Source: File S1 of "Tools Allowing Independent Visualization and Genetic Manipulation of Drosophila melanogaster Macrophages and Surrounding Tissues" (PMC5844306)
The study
The authors build transgenic fly lines for seeing, sorting and genetically manipulating plasmatocytes (the Drosophila macrophages) separately from the tissues around them, and test the lines at different life stages.

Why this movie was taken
It tests the nuclear marker line srpHemo-H2A::3xmCherry for live imaging and tracking. A plasmatocyte promoter (srpHemo) drives part of histone H2A fused to three copies of mCherry, so red marks plasmatocyte nuclei; other tissues are not labelled on purpose. No other treatment is described. One living embryo, about stage 10-12, is shown in a single panel: the anterior dorsolateral region, with anterior left and dorsal up (orientation as stated for the related figure). Two-photon imaging, 1100 nm excitation, 1 µm z-steps, 28.5 °C. Frames are 40 s apart; the printed clock runs from 0 to 7080 s (about 2 h). The scale bar has no printed value; the related figure stills give 40 µm, but it is unsure that this applies here.

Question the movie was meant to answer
Can individual plasmatocyte nuclei be followed live with this marker, and how do their positions change over time?

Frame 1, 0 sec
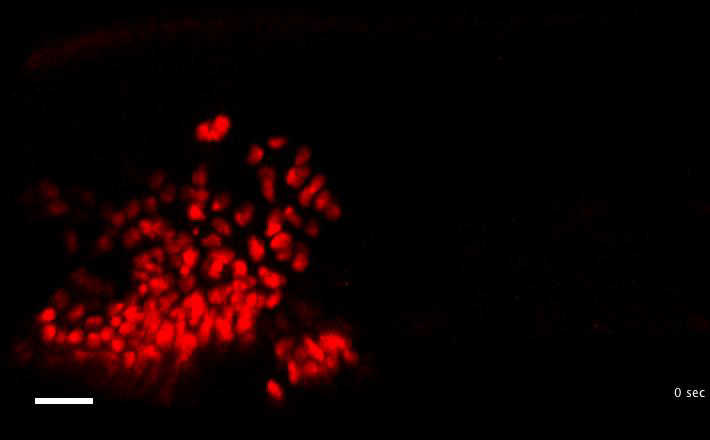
Plasmatocytes, the embryo's macrophages, arise in the head mesoderm and later disperse throughout the body, where they engulf dying cells and secrete extracellular matrix. In other work, Pvf ligands signalling through the receptor Pvr guide and sustain them along stereotyped routes, including toward the extended germband, which they enter by squeezing between ectoderm and mesoderm, and along the ventral nerve cord. Here the srpHemo promoter drives H2A::3xmCherry, which is built into chromatin, so each signal marks a nucleus; cell bodies, protrusions and surrounding tissues stay unseen. The test is whether these nuclei remain separable enough to follow as the population spreads.

At the start, dispersal is still at an early stage. Most plasmatocytes remain crowded in the ventral head, where their nuclei overlap, while dorsally and posteriorly they thin into a fan of separate nuclei, several of them elongated. These outer cells are probably the leading migrants approaching the germband, though one frame cannot show direction. A separate group lies ventrally, just behind the main mass, possibly starting another route, and a tight pair or small cluster sits furthest dorsally. The trunk behind them contains no clear labelled nuclei, so plasmatocytes have not yet colonised the part of it being imaged.

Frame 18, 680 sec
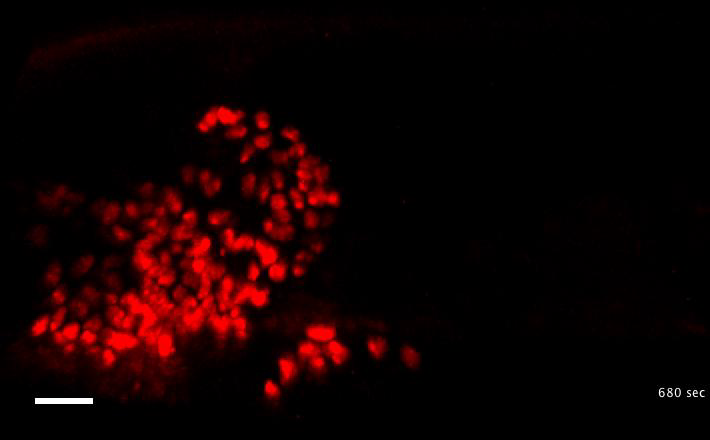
Plasmatocytes are now advancing along two routes with different behaviour. The ventral group is unpacking into a file. Its front barely moves at first, then from about 240–320 s two nuclei pull away posteriorly, one behind the other, and the leader gains roughly one scale-bar length overall. The rearmost nucleus hardly shifts, so the group stretches rather than sliding as a block, probably the start of spread along the ventral side of the trunk.

The dorsal fan behaves differently: its posterior edge holds almost the same position while nuclei shuffle behind it and gather along a curved margin. Others fill the gap toward the dorsalmost cluster, linking it to the fan. This stalled edge would fit cells held at the germband, where other work describes a slow, tissue-limited entry, but the unlabelled tissue leaves that unproven. The head mass is loosening, with more gaps between nuclei. Isolated leaders are easy to follow, whereas nuclei in the dense core still overlap.

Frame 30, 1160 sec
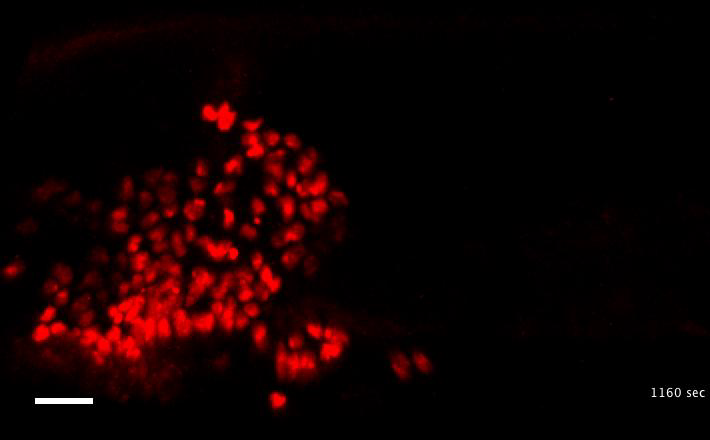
The ventral plasmatocytes are being reinforced from behind while their advance slows. The leader now gains only about a fifth of a scale-bar length, and its follower nearly catches up, leaving a close pair. The cluster behind stays put, so its gap to the pair widens, but it gains nuclei, and from about 1000 s another bridges the space to the head mass. That points to recruitment along a shared ventral route, although cells rising from deeper planes could add to the count. The pair's slowing may mean local confinement or a weaker cue; neither is visible here.

The dorsal fan's posterior edge still barely advances, consistent with a continued tissue limit. Behind it, plasmatocytes spread through the gap between fan and head mass, while the dorsalmost cells draw into a compact cluster. A separate nucleus appears at the anterior extreme by about 920 s and shifts farther forward, so dispersal is not solely posterior. Looser spacing makes more nuclei separable, but the ventral head core still overlaps.

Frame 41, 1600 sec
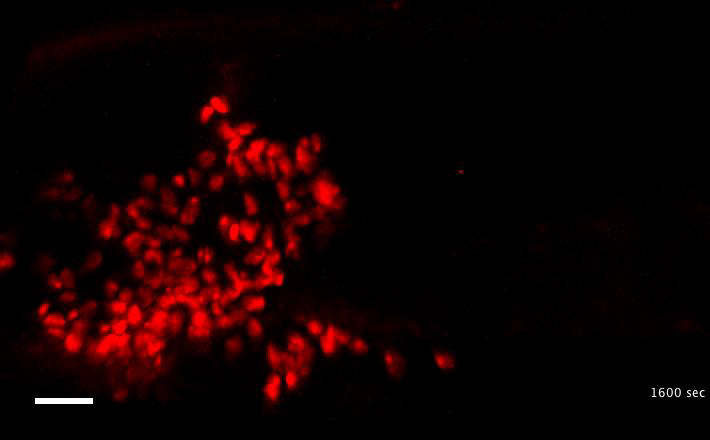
The ventral plasmatocytes are separating into individually advancing cells. The leader moves on again from about 1320 s, gaining over a third of a scale-bar length, while its former close follower stalls and even slips back slightly. The pair's gap therefore roughly doubles, which argues against a barrier stopping both cells and suggests each responds separately to its surroundings. Mutual repulsion on contact, known among plasmatocytes at later stages, could contribute, but contacts are invisible with a nuclear marker. Behind them, the cluster stretches posteriorly into a short chain, probably the next recruits.

The dorsal fan still gains no ground: its nuclei bunch at the posterior tip and along the upper margin while gaps open behind, fitting continued arrival at a restricted entry. Within the fan, several nuclei pack together by 1240 s, then resolve again by 1600 s, so this is temporary crowding or overlap in depth. Such episodes, like the persistent head core, would challenge automated tracking; the ventral leaders remain unambiguous.

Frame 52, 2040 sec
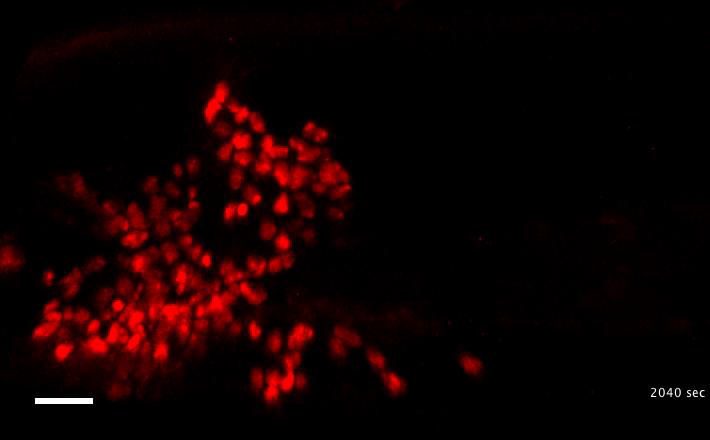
The ventral plasmatocytes now peel off one at a time, each on its own path. The leader keeps moving steadily, gaining nearly half a scale-bar length posteriorly. Its former follower makes no posterior progress but drifts ventrally, and the front nucleus of the chain leaves and closes in behind it. The next nuclei also separate from the largely stationary cluster. The follower is therefore still motile but probably steered differently, which fits local cues or cell-cell contacts more than a common barrier.

The dorsal fan creeps posteriorly by only about a tenth of a scale-bar length, so the tissue-limit idea still stands. Its bunched tip loosens into separate nuclei, while a gap widens between fan and head mass, leaving a link mainly along the posterior margin. Plasmatocytes may be moving around unlabelled tissue there. After about 1880 s the dorsalmost cells extend farther dorsally. A compact, bright pair inside the gap could be dividing cells or close neighbours; nuclear shape alone does not decide.

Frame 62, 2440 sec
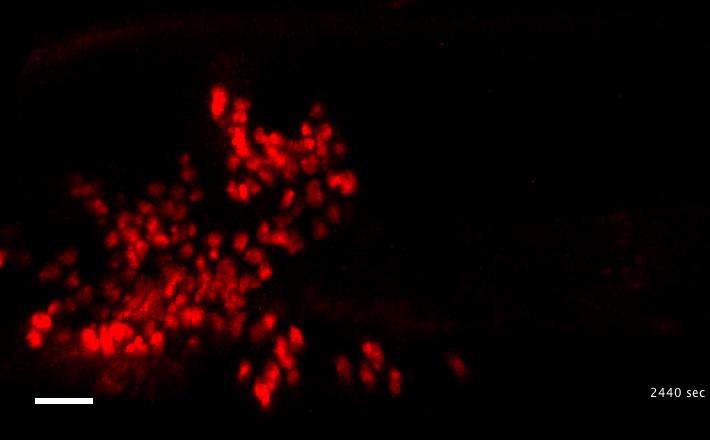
The ventral plasmatocytes have halted and are regrouping, so their spread is not a steady outward march. The leader retreats about a quarter of a scale-bar length. Its nearest follower holds position while other chain nuclei gather just behind it, which argues against a uniform embryo shift. The retreat is probably a repolarised cell or one drawn back by local tissue.

The dorsal fan is still largely held posteriorly, but its upper posterior corner extends dorsally. Its nuclei crowd together by about 2120–2240 s, then partly resolve. The bright pair in the gap drifts dorsally to join the fan without separating, making close neighbours likelier than division.

A cell at the head mass's dorsal margin probably does divide: one bright nucleus narrows into a thin bar by 2160 s, splits into two small pieces by 2200 s, and these lie about 0.4 of a scale-bar length apart by 2240 s. That sequence and compactness fit chromosome segregation, which H2A can reveal; two overlapping nuclei parting is a weaker alternative. Ventral head nuclei also pack tightly again, defeating individual tracking there.

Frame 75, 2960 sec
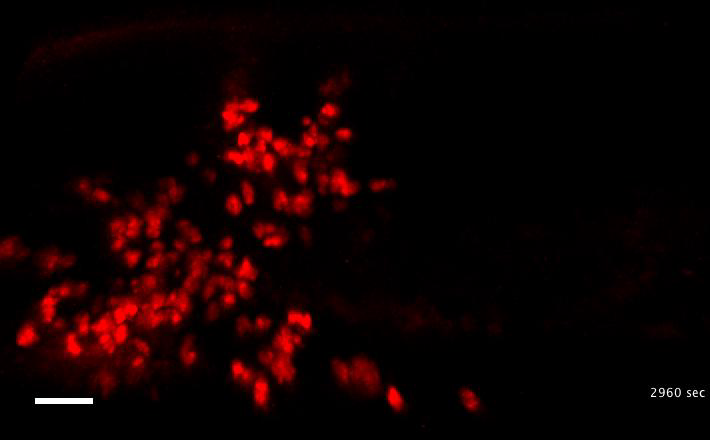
The dorsal plasmatocytes may be starting to get past the edge that has held them. By 2600 s a nucleus stands clear of the fan's posterior margin, and by 2960 s it lies about half a scale-bar length beyond, drawn out along its direction of advance, while most neighbours stay behind. One cell leading the rest fits slow entry into a tight tissue space, probably beside the germband, but the substrate is unseen. The fan's upper posterior corner also reaches farther dorsally. Behind it, the bridge from the head mass thins into small separate groups.

The ventral leader resumes moving after about 2600 s, but mainly ventrally, with little posterior gain. Its follower also shifts ventrally, whereas the rear cluster does not, which suggests local steering.

Between these two routes a faint granular band brightens and lengthens posteriorly, by roughly 0.6 of a scale-bar length from about 2560 s. It is probably a third stream of plasmatocytes lying deeper, because the faint background farther back drifts the opposite way; autofluorescent yolk remains possible. Anteriorly, more nuclei reach the head's front margin, so spread continues both ways.

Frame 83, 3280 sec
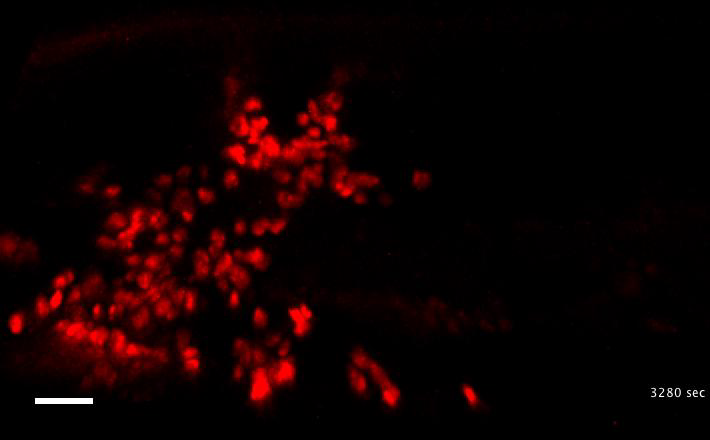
The dorsal plasmatocytes are now passing the edge that held them, in sequence. Their leader moves posteriorly at a steady rate, gaining about two-thirds of a scale-bar length, and its drawn-out nucleus rounds up, as if the confinement had eased. A short string of nuclei follows, extending the fan's tip by roughly a third of a scale-bar length. This supports a pioneer opening the way, as proposed for germband entry in other work, although the tissue is unseen. Single nuclei also scatter from the head's dorsal margin toward the fan, so resupply has not stopped.

The ventral leader barely moves, and from about 3160–3200 s its nucleus shrinks to little more than half its area and brightens sharply. Because H2A sits in chromatin, this fits condensation on entering mitosis, which would also explain the pause; rising toward the surface would brighten a nucleus but not compact it. The clump behind resolves into separate elongated nuclei, and the rear cluster's chain breaks apart.

In the loosening head core, a narrow bright nucleus at 3080 s becomes two small ones by 3120 s, about a quarter of a scale-bar length apart by 3280 s. This is another probable division, though overlapping neighbours parting could mimic it.

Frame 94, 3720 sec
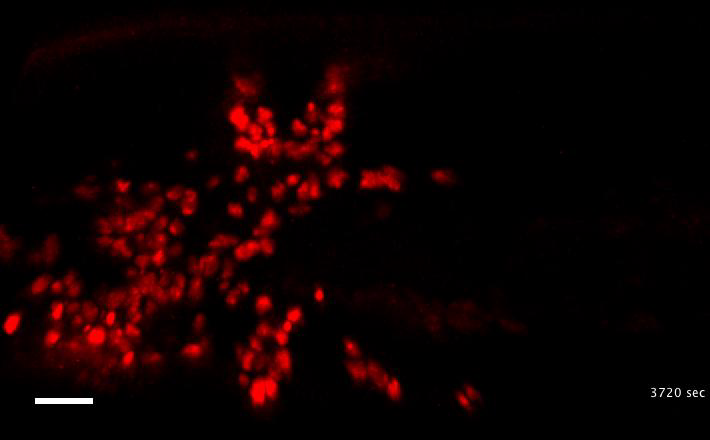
The dorsal plasmatocytes have turned their breakthrough into a file of cells. The leader keeps moving posteriorly but more slowly, gaining about 0.4 of a scale-bar length, and its nucleus lengthens again, so its release from confinement was probably only partial. The followers line up behind it by about 3640 s and advance by nearly half a scale-bar length, narrowing the gap. One route shared by successive cells fits a path opened by the pioneer, though a common cue would do the same. Separate nuclei now string along the bridge from the head mass, so supply continues. Both dorsal corners of the fan also strengthen, either by arrivals or by cells rising into view.

The ventral leader stays stalled because it is very probably dividing. Its compacted nucleus stays bright for about five minutes, thins into a narrow plate by 3560–3600 s, splits at about 3640 s, and forms two parallel bars that draw apart by 3720 s, as expected of metaphase followed by anaphase. In the rear cluster, one compact nucleus parts posteriorly from a bright clump by 3520 s, while the others link into a dorsoventral column, so local rearrangement outweighs posterior spread.

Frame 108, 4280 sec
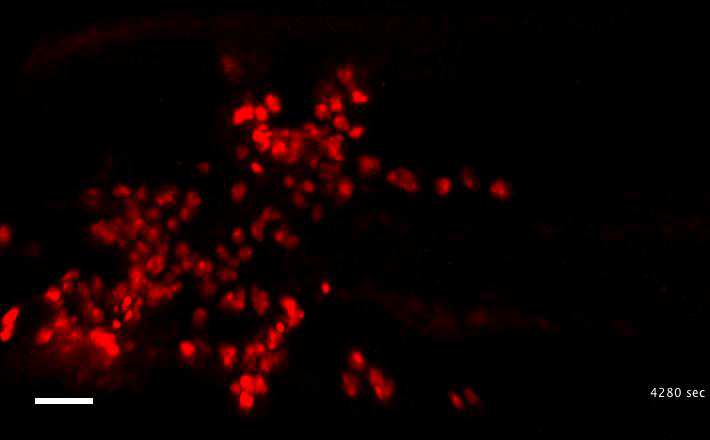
The dorsal plasmatocytes spread their file out into single cells. The leader gains about one scale-bar length posteriorly at a fairly steady pace, faster than before. The followers, crowded together at 3720 s, peel apart from about 3920 s, and the foremost narrows its gap to the leader. They keep to nearly the same line, so they probably share one corridor or cue. Because the leader speeds up again, its earlier slowing was temporary. Behind them the bridge from the head thins into scattered nuclei, though the file still connects to the fan.

The ventral leader's two daughters are clearly separate by 3800 s and stay side by side, about a quarter to a third of a scale-bar length apart. At 3840 s they share the signal about equally, and together they hold about as much as the parent nucleus did, which supports division over a second cell arriving or a nucleus fragmenting. Neither daughter has advanced yet, and the clump behind opens into distinct nuclei without posterior gain, so the ventral front stays stalled while the dorsal one extends.

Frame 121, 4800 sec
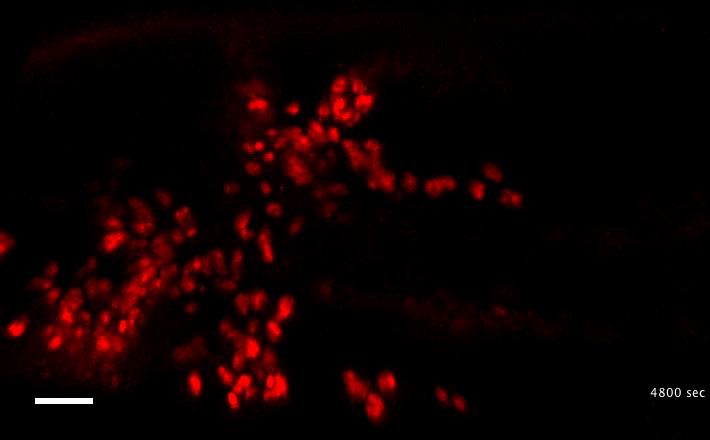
The dorsal plasmatocytes are consolidating their route rather than extending it. The leader advances until about 4440 s, falls back about a third of a scale-bar length by 4560 s as a follower draws level, then recovers, for a net gain of only about a fifth. The two nuclei overlap during the reversal and may have swapped places. The ventral nuclei do not rebound in step, so the reversal is probably local to the file, from repolarisation or resistance ahead. Meanwhile the fan's posterior corner feeds into the rear, making a nearly continuous chain; supply is not what limits the leader.

By 4800 s the fan's upper posterior nuclei form a ring, perhaps around unlabelled tissue or a dying cell.

The ventral leader's two daughters retreat about a quarter of a scale-bar length together. They stay distinct but close, as sisters slow to part would, so division has not yet supplied a cell that advances. The trio behind shifts ventrally. The compact nucleus lying apart from the rear cluster dims by about 4560 s, so it probably sank or was lost. The head core dims and loosens, leaving more nuclei separable.

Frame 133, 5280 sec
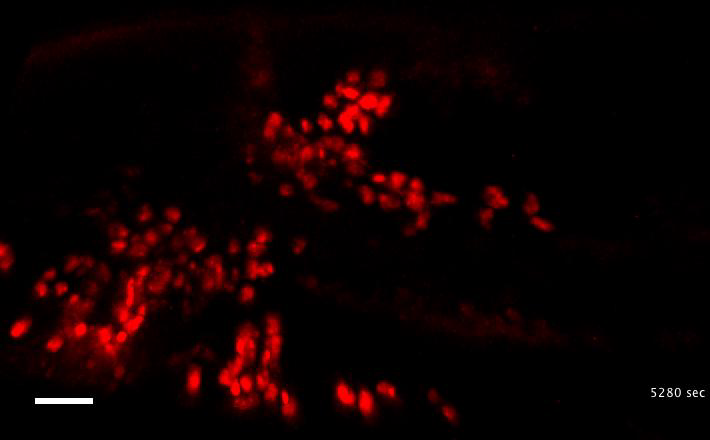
The dorsal plasmatocytes are pushing their file onward again, but the chain breaks into small groups. The two front nuclei gain about half a scale-bar length posteriorly, bending ventrally, with two or three nuclei close behind. From about 5120 s a gap opens behind these, while the rear fills into a broad clump of arrivals and a short ventral spur appears by 5200 s. One drawn-out nucleus points into the gap, probably the next recruit. Cells therefore seem to leave the clump in batches, though movement of unseen tissue could also bend the file.

The ring was transient: its nuclei stretch into a band by 4880 s, then regroup compactly, weakening the idea that they surround a fixed structure. The bridge to the head breaks as its nuclei regroup ventrally, so visible resupply to the fan has stopped for now.

Ventrally, the leading pieces slip back slightly and the trio falls into a row. The rear cluster forms two dorsoventral columns by 4960 s, possibly following tissue boundaries.

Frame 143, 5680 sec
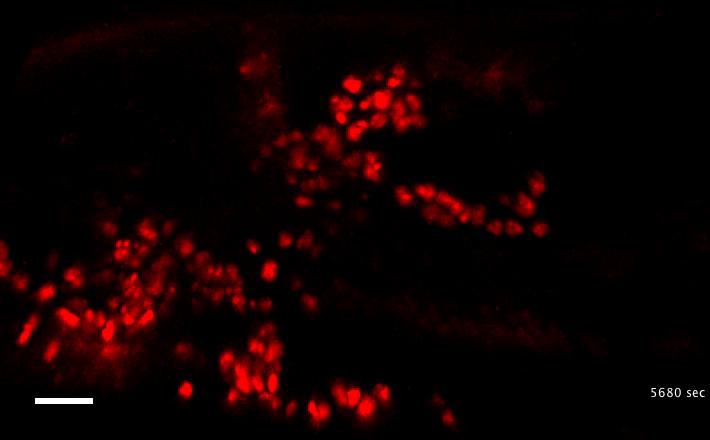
The dorsal plasmatocytes have stalled at the front of their file while later cells keep arriving, so the broken chain closes up. The front gains almost no posterior ground, but the clump behind stretches into a nearly single row that reaches the leaders by about 5480 s. Its rear end shifts posteriorly by over half a scale-bar length, opening a gap to the fan, so the file probably no longer depends on a continuous column of cells. At the front, nuclei spread dorsally and ventrally, perhaps probing sideways where forward movement is resisted.

The fan's upper posterior cells again form an arc by 5400 s, then open into separate nuclei, reaching half a scale-bar length farther posteriorly; this looks more like rearrangement during spreading than a fixed ring. A small group leaves the head into the gap, so resupply partly resumes.

Ventrally, the leading pieces stay put, but a nucleus from the rear cluster joins the trio and another follows. That cluster's two columns merge by about 5480 s, weakening the tissue-boundary idea.

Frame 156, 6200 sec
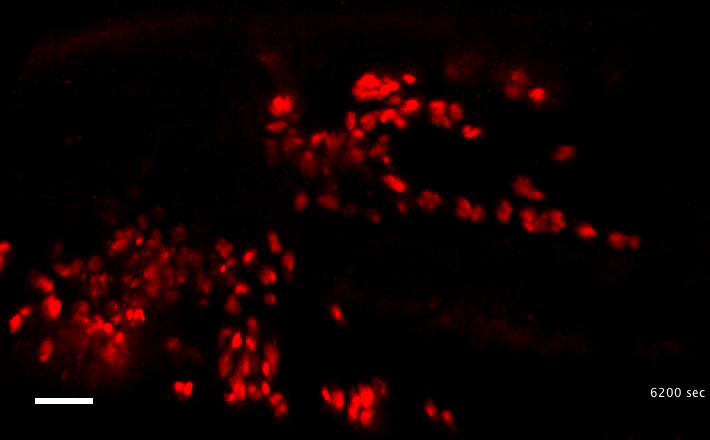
The dorsal plasmatocytes have broken through their stall and are spreading along two sides of an unlabelled region. The front of the file advances about 1.6 scale-bar lengths posteriorly, steadily until about 6040 s and then more slowly. Nuclei bridge the gap to the fan by 5760 s, and the file stretches into well-spaced small groups, so it is again fed from behind, contrary to the independence suggested earlier. Meanwhile the fan's upper posterior corner sends out a second strand, gaining nearly one scale-bar length, and one nucleus leaves the file's front dorsally, then almost stops. Cells probably follow tissue surfaces around the dark area, perhaps germband. Germband retraction could carry some posteriorly, since the ventral leaders do not share the advance. The brighter nuclei beyond the upper strand probably rose from depth, as haze preceded them there.

Ventrally, the leaders hold position and the group behind contracts by 5840 s, then partly reopens. The rear cluster's two columns reappear by 6120 s, reviving the idea of a tissue constraint.

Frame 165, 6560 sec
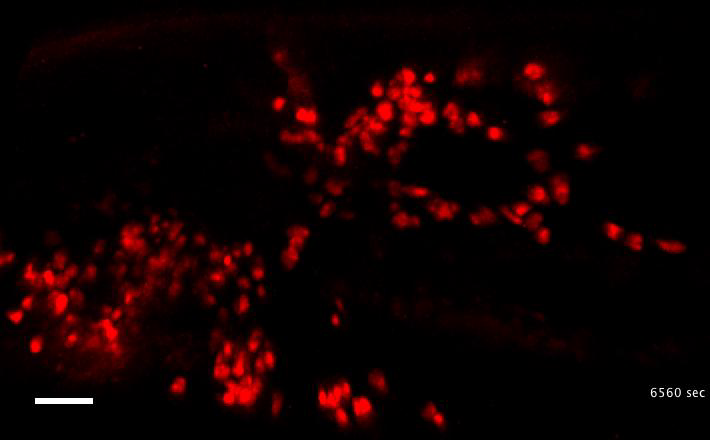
The dorsal plasmatocytes are dividing their effort at the front: a few continue posteriorly while the rest turn dorsally and begin to enclose the unlabelled region. Three leading nuclei gain about 0.8 of a scale-bar length and, by 6400 s, have left a gap of roughly one scale-bar length behind them. The nuclei behind gather and spread dorsally, while nuclei above them align along the far side of the dark area, helped by a faint one that probably rose from depth. The upper strand gains only about 0.4. This supports migration around a tissue surface. Because the leaders outpace their neighbours, a shared tissue shift such as germband retraction cannot explain all their movement.

A small group leaves the head and links to the fan by about 6400 s, then partly bunches, so resupply resumes intermittently.

Ventrally, the leading pair draws closer without advancing, and the group behind loosens. The rear cluster's columns merge again, so they are not a stable tissue imprint.

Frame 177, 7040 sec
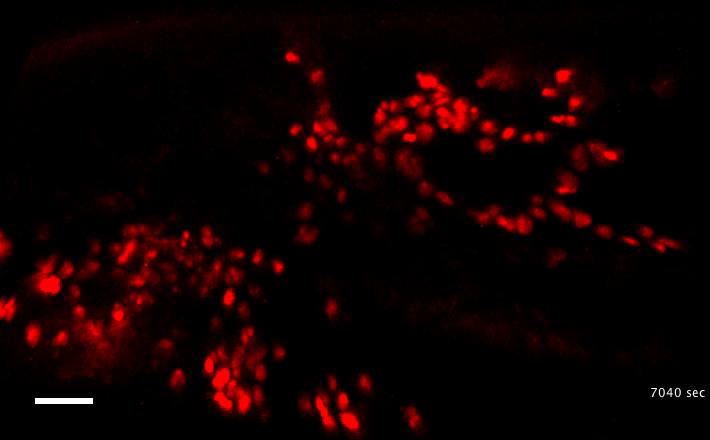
The dorsal plasmatocytes have stopped extending their front and are instead completing a ring around the unlabelled region. The leaders slip back by about a third to half of a scale-bar length until about 6840 s, then recover by 7040 s, while followers close the gap and restore a continuous file. On the region's anterior side, scattered dim nuclei draw into an arc by 6960 s, linking file and upper strand. The strand's tip gains about 0.8 of a scale-bar length in single file, which strengthens the idea of migration along a tissue surface.

At the fan's anterior corner another line of cells becomes visible: from about 6680 s nuclei stand one above another toward the dorsal surface. They brighten where a dim streak already lay, so cells rising from depth contribute along with any dorsal migration.

Nuclei on the region's posterior margin and in the fan also shift posteriorly, by roughly 0.4–0.7, so germband retraction may be carrying cells as well as letting them pass; the stalled leaders show that any such drift is not uniform. One nucleus leaves the file ventrally from about 6720 s, and the small group between head and fan moves dorsally and separates.

Ventrally, the leading pair and the group behind slip anteriorly, the pair by about 0.4. Faint background in the posterior ventral trunk drifts the same way, though more slowly, so tissue displacement probably contributes.

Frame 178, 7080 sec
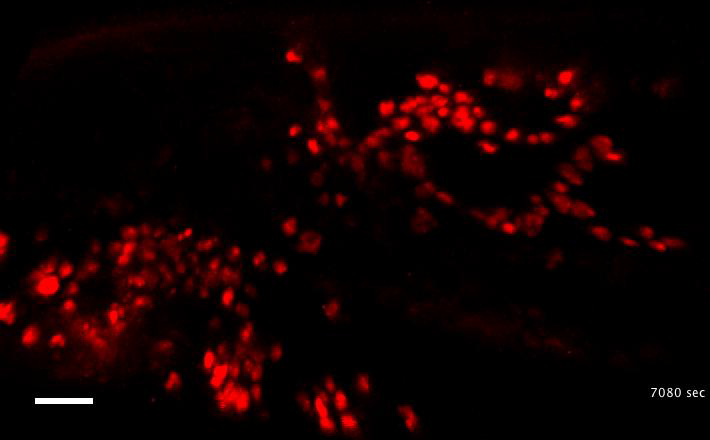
Over this last 40 s the plasmatocytes mostly hold their positions, so the final pattern is set by the earlier migration. The file's leaders and the upper strand's tip gain almost nothing. On the unlabelled region's posterior margin, nuclei lengthen and fall into a nearly continuous row, which strengthens the idea that cells spread along a tissue surface. A gap remains on its ventral anterior side, so the ring is still incomplete. Drawn-out nuclei also now link the fan to the scattered cells in front of it. Between head and fan, two nuclei appear farther ventrally, against the earlier dorsal drift, but the shift is large for one interval and a change in depth could mimic it.

Ventrally, the leading pair and the group behind stay stalled. Overall, the marker lets isolated nuclei be followed through advances, stalls and reversals, while crowded regions defeat confident tracking; the forces and cues remain unseen.

